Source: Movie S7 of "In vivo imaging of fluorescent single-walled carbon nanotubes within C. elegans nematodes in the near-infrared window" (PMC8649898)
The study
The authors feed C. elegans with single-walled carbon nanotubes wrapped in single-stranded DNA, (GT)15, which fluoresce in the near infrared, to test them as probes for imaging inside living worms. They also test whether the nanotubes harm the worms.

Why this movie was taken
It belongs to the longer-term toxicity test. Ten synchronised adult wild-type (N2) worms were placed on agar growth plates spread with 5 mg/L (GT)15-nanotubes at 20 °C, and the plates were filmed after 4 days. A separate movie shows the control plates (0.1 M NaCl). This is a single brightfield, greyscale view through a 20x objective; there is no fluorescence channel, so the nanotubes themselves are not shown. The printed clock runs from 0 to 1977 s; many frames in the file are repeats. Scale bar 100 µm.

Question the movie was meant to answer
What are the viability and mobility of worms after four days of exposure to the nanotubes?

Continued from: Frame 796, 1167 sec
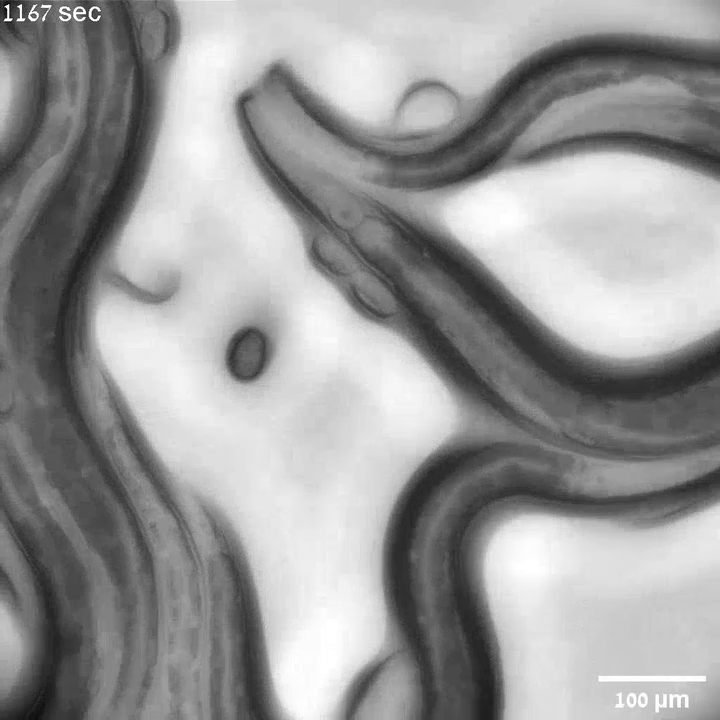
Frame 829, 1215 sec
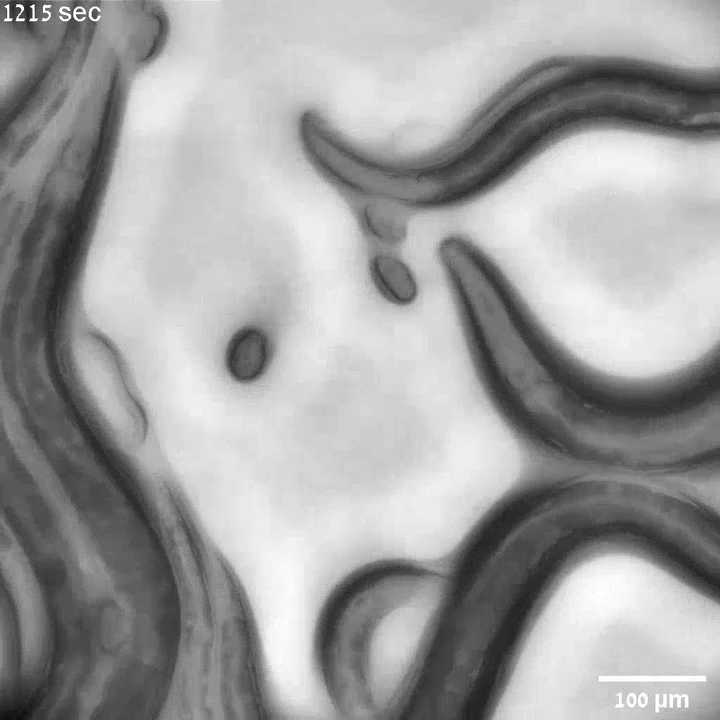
The thick newcomer runs a full reversal and then resumes forward crawling. It has backed up slightly, about 15 µm, by 1175 s, before a neighbour's tapered end touches its flank at 1180 s, so that touch probably did not start the retreat, though it may have prolonged it. Its tip then pulls back until 1202 s at about 14 µm/s on average, reaching roughly 20 µm/s after 1193 s, while its terminal bulb comes into view about 160 µm behind the tip, supporting the head reading. By 1215 s the head has swung back toward its former path and the bulb has advanced about 120 µm in 9 s (13 µm/s), probably as A-type drive gives way to B-type drive. The two loose eggs stay behind, probably held to the thinner worm by water film.

The central worm lifts its head off the newcomer, curls away by 1175 s and crawls on at 5-6 µm/s until its front leaves view, completing its turn. The thinner worm swings its freed head, extends, then backs about 70 µm. A larva uncoils from its hook and undulates along the pack.

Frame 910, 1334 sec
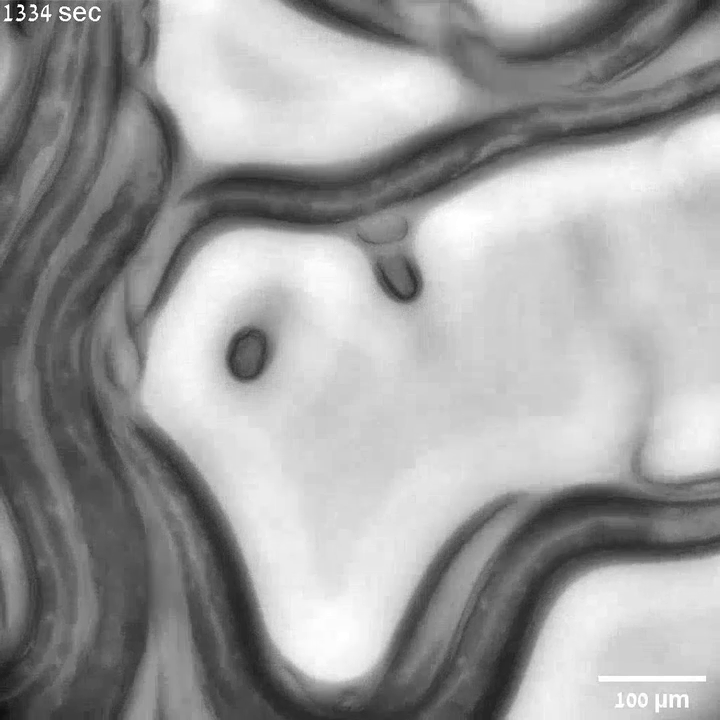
The thick newcomer makes the most sustained net forward run so far. By 1237 s its head has crossed the thinner worm's body, and the broad mid-body follows the same U-shaped track. The hind body then narrows until a pointed tail trails at 1316 s and leaves by 1334 s, confirming the earlier head reading. If it is about 1 mm long, its pace is near 10 µm/s, slow but probably steady, with B-type motor neurons passing bends from head to tail. Crossing a neighbour prompts no visible retreat, further weakening contact as a general trigger for reversal.

The thinner worm ends its withdrawal and advances its front roughly 200-250 µm, mostly after 1272 s, bending its head down along the pack. The two eggs barely shift as its flank slides past.

A slender worm lying along the lower adult lifts its end into a hook by 1316 s, probably a head swing, then withdraws. Whole-body propulsion thus persists, although normal speed remains untested.

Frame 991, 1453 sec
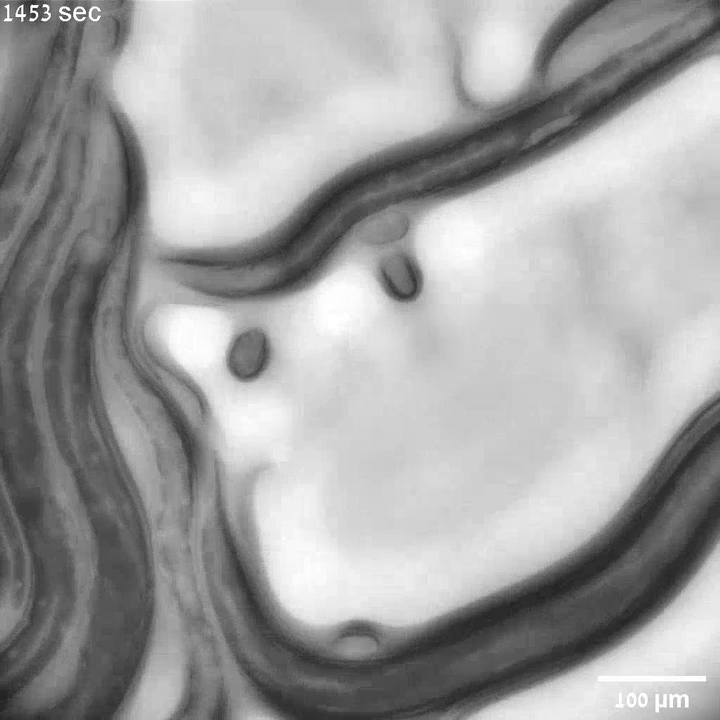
The thinner worm turns from probing to backing up. It holds its head down along the pack until about 1395 s, then lifts it away and straightens its front. Its lens-shaped patch shifts only about 50 µm rearward, so most of the head's displacement comes from bending. That suggests dorsal-ventral switching in head and neck muscle plus a short, probably A-type-driven, reversal.

A larva hooks beneath this neck at 1351 s. A slender body, perhaps the same one, curls around the isolated egg at 1413 s and has left by 1453 s without moving it. This fits larval foraging.

A pack adult, identified by its terminal bulb, backs up about 65 µm between 1413 and 1431 s, swings its head into open agar, then partly recovers.

The lower adult's thick mid-body sweeps inward, its flank carrying a clear dome about 50 µm sideways. The dome could be a trapped egg or the vulva; no egg separates, so laying is not shown. Local exploration continues across ages.

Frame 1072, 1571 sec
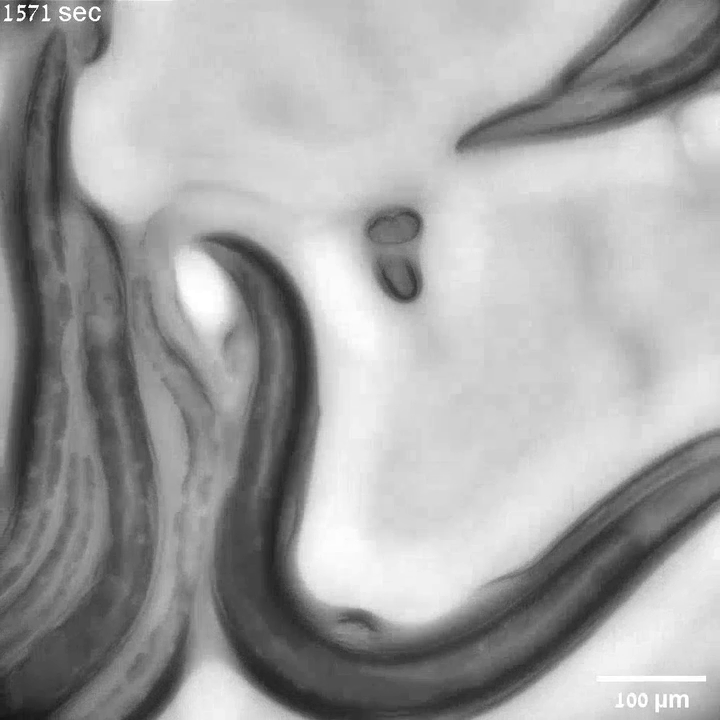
The lower adult makes a reversal and then the fastest run seen so far. Its tapered end, lying along the pack, pulls back between 1492 and 1532 s, then crawls out again and covers roughly 400 µm from 1554 to 1571 s (20-25 µm/s), hooking over the isolated egg's site and probably hiding or displacing it. Whether this end is head or tail is unclear, so the circuit driving the run is too. Still, muscle after four days of exposure can power more than slow dwelling.

The clear dome stays put while this adult slides away and back, so it is probably a loose egg, not the vulva.

The thinner worm backs up about 290 µm, mostly after 1492 s (about 4 µm/s), a sustained reversal probably driven by A-type neurons. A slender body's end extends from the pack toward it, then withdraws after 1532 s. The two eggs barely move as their neighbour leaves.

A pack adult's pharynx-intestine boundary retreats about 100 µm by 1554 s, then recovers slightly.

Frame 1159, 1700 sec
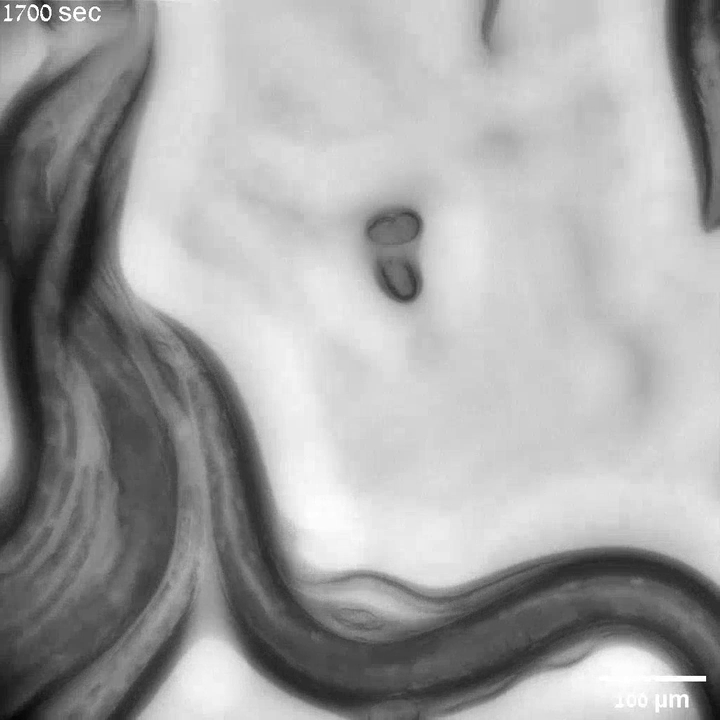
The lower adult's fast run now reads as a reversal. As its tapered end climbs about 170 µm farther along the pack by 1593 s, a blunt end preceded by a paler, pharynx-like stretch slides into view at its opposite extremity. The traceable body is just under 1 mm long, adult length, making the tapered end probably its tail. It then switches direction: the tail draws back at roughly 5-8 µm/s until about 1633 s while its front turns and leaves view. A-type motor drive probably gave way to B-type. The withdrawing tail uncovers the isolated egg about 50 µm from its former site.

A pack adult's pharynx-intestine boundary also retreats about 115 µm between 1593 and 1615 s; by 1678 s, darker gut fills the place its head had occupied, so it too probably resumed forward crawling.

The thinner worm keeps backing out, and between 1642 and 1656 s a second, clearly thicker animal slides over its tip. By 1669 s only this thicker worm's front is visible, and it pushes some 90 µm into open agar by 1700 s. One neighbour's exit and another's advance along the same track show independent direction choice. A slender body, probably a larva, arches over the stationary lower egg by 1678 s.

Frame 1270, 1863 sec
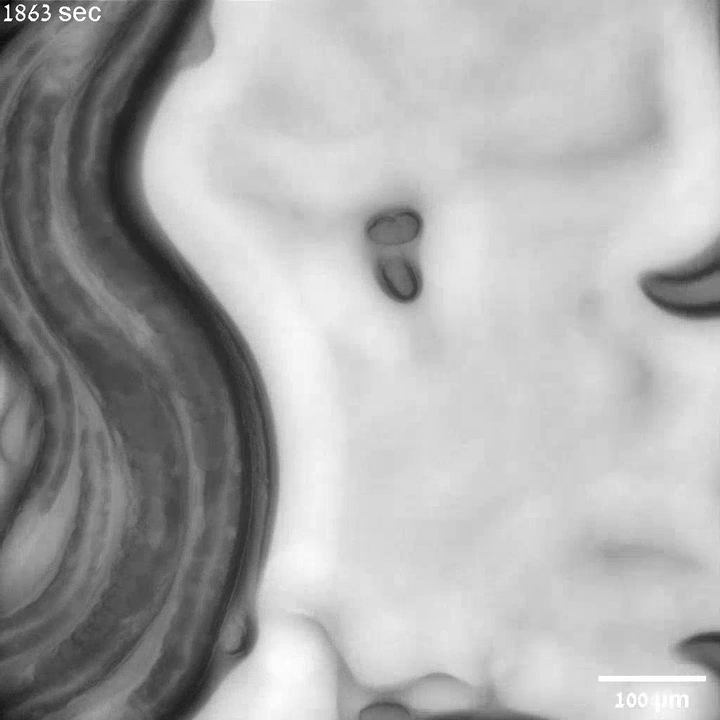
The lower adult makes another whole-body run, probably a reversal if the earlier tail reading is right. Its body slides up along the pack from about 1727 s, and its blunt, pale-fronted end comes into view by about 1739 s. Its pharynx-intestine boundary is drawn back roughly 210 µm by 1761 s (about 10 µm/s), then slows. By 1837 s it lies flank to flank with its neighbours, their bends nested, and the pack is nearly still through 1863 s. Such quiet fits dwelling as well as mild slowing. The clear dome lags as the body leaves, then is drawn about 80 µm into the pack between 1788 and 1837 s, as a loose egg held by water film would be.

A larva of about 200 µm, near L1 size, crosses open agar in S-shaped waves, covering some 500 µm by 1784 s (about 6 µm/s). If newly hatched, it has only three ventral cord motor neuron classes, against eight in the adult (PMC3240509), so that simpler circuit works here.

The thicker worm that followed the thinner one in extends about 250 µm, its terminal bulb showing this end is the head. It meets the larva at 1740-1753 s without an evident retreat, then withdraws after about 1793 s. A tapered end, perhaps its own, enters by 1863 s. The two eggs remain in place, unhatched.

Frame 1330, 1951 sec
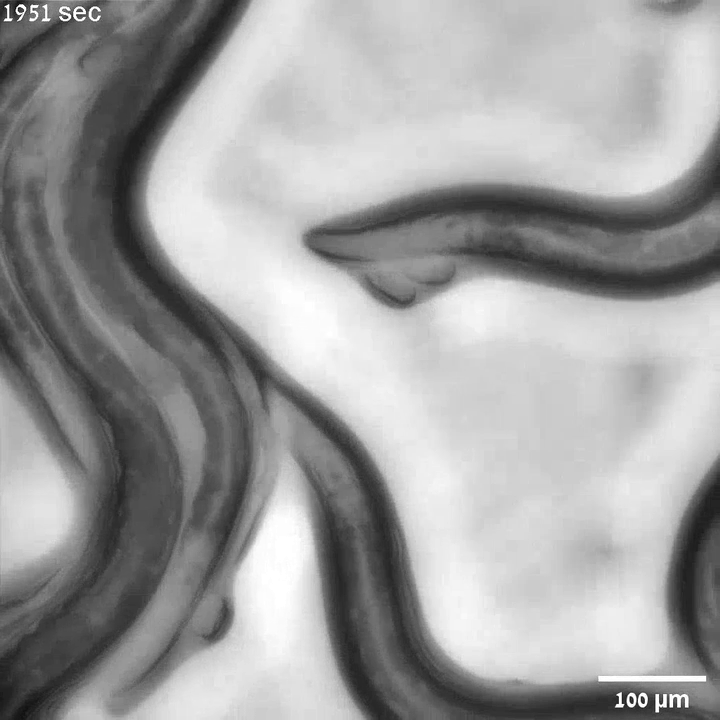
Two worms crawl forward and explore after the quiet spell. The upper animal's narrow front enters, straightens by 1876 s, hooks to one side by 1907 s, then swings back over the egg pair by 1938-1951 s. Darker gut begins about 145 µm behind its tip, after a pale, pharynx-like stretch, so this is probably its head. Most of the advance comes before 1907 s; afterward the gut creeps while the head does the bending. SMD- and RMD-driven head bending on slow B-type forward drive would explain that split. The head displaces the upper egg by about 50 µm while the lower one barely shifts, again showing both are loose.

A second worm lifts its tapered front off the lower edge by 1894 s and meets the pack by 1951 s at 4-5 µm/s, its hind body following the same curve. The pack loosens: one adult withdraws until its pale end shows, leaving the dome-like egg nearly in place. The earlier stillness was therefore temporary, not paralysis.

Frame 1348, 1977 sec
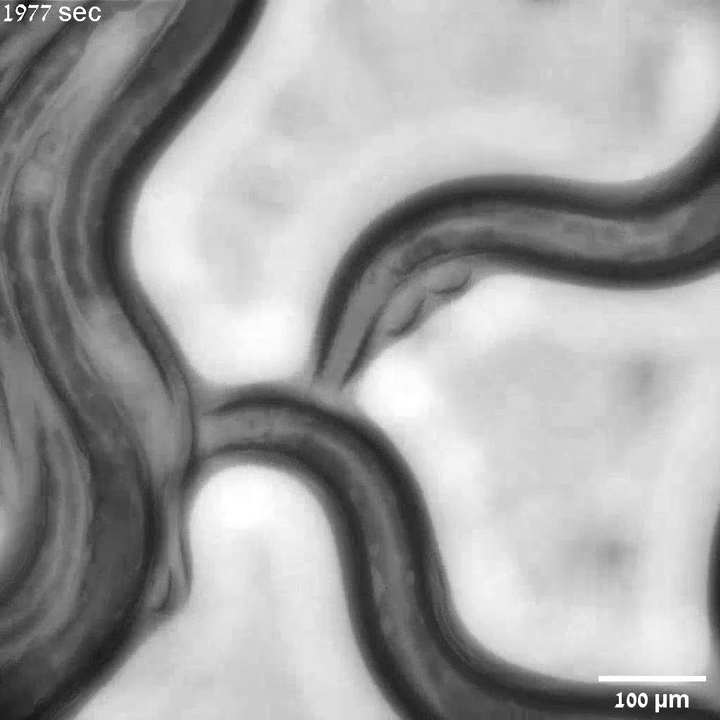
The upper animal couples foraging head swings to forward crawling. Its head dips, lifts and dips again between 1955 and 1964 s, then bends into a deep hook by 1973 s and meets the second worm's flank by 1977 s. Alternating head-muscle drive from SMD and RMD probably powers the swings. Its pharynx-intestine boundary advances about 80-90 µm (roughly 3 µm/s), so B-type drive no longer looks as minimal as during the preceding creep.

A pack adult continues its reversal, its pale front retreating some 200 µm at about 8 µm/s, probably under A-type drive. The dome-like egg is drawn about 50 µm into the pack, probably by the water film. The second worm arches more deeply against its neighbours, its front hidden among them.

At the end, animals still switch direction and bend independently after four days of nanotubes. That argues against gross paralysis in those seen; survival of all ten founders and normal speed need counts and controls.

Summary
Each worm crawls by contracting body-wall muscle along one side while relaxing the other. Command interneurons select forward or backward drive, while head motor neurons add exploratory swings; these circuits are known from other work, not imaged here. From 0 to 551 s, adults and smaller worms shuttled locally, as in dwelling on food, and slender larvae were already looping among them at the start. The central worm reversed for most of its length (669-775 s), probed its neighbours with its head, then made a steep turn (1118-1167 s). A thick newcomer crawled forward until its tail left view (1215-1334 s). The lower adult made the fastest run seen, 20-25 µm/s, probably backward (1554-1571 s), while most measured movements were about 3-14 µm/s. One larva near L1 size crossed open agar by 1784 s. Loose eggs lay among the animals, and adults packed together at the left. After near-stillness of the pack at 1837-1863 s, animals were moving again by 1876 s and bending until 1977 s.

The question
The movie answers this partly. Many worms are alive and mobile after four days: they bend smoothly, reverse, turn and restart after pauses. The clearest evidence is the central worm's reversal and turn (669-1167 s), the newcomer's run (1215-1334 s), the lower adult's fast run (1554-1571 s) and renewed movement after stillness (1876-1977 s). No animal was recognisably dead, but worms hidden in the pack cannot be scored. This argues against widespread gross paralysis. It cannot give a survival fraction, because founders and offspring mix and leave view. Nor does it exclude slowing: in the companion four-day NaCl movie, body outlines shifted faster (mean about 1.2 against 0.7 µm/s), and one free adult there moved at roughly 35-45 µm/s in the first seconds. That is one field per condition, the exposed field is about twice as crowded, and outline shift understates sliding along a track, so the difference is a lead, not a toxicity result. Nanotube uptake was not imaged.

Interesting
First, eggs, small larvae and a probable L4 (the worm with the lens-shaped patch) share the plate. Founders probably laid eggs early in the exposure and some offspring developed. The control movie also holds eggs and larvae, so this mixing is not peculiar to exposure. I am confident that reproduction occurred, but unsure of its rate. Daily transfer of founders, with brood, hatching and stage counts against controls, would test it.

Second, adults accumulate flank to flank from 189 s onward, although N2's npr-1 allele normally suppresses clumping. Control worms also lie flank to flank at times, and water surface tension can bind colliding worms (PMC6379388), so film and density are likelier than a nanotube effect; patchy food or altered oxygen sensing remain weaker possibilities. Compare controls at matched density, food and moisture, and vary oxygen.

Third, most crawling is slow, and prolonged contacts often bring no prompt retreat (845-885, 947-969, 1043-1070 s). This could be dwelling, touch habituation or mild impairment; I moderately favour dwelling, less firmly given the livelier control field. Faster-sampled tracking on and off food, with nose-touch and gentle-touch tests against density-matched controls, would separate these.

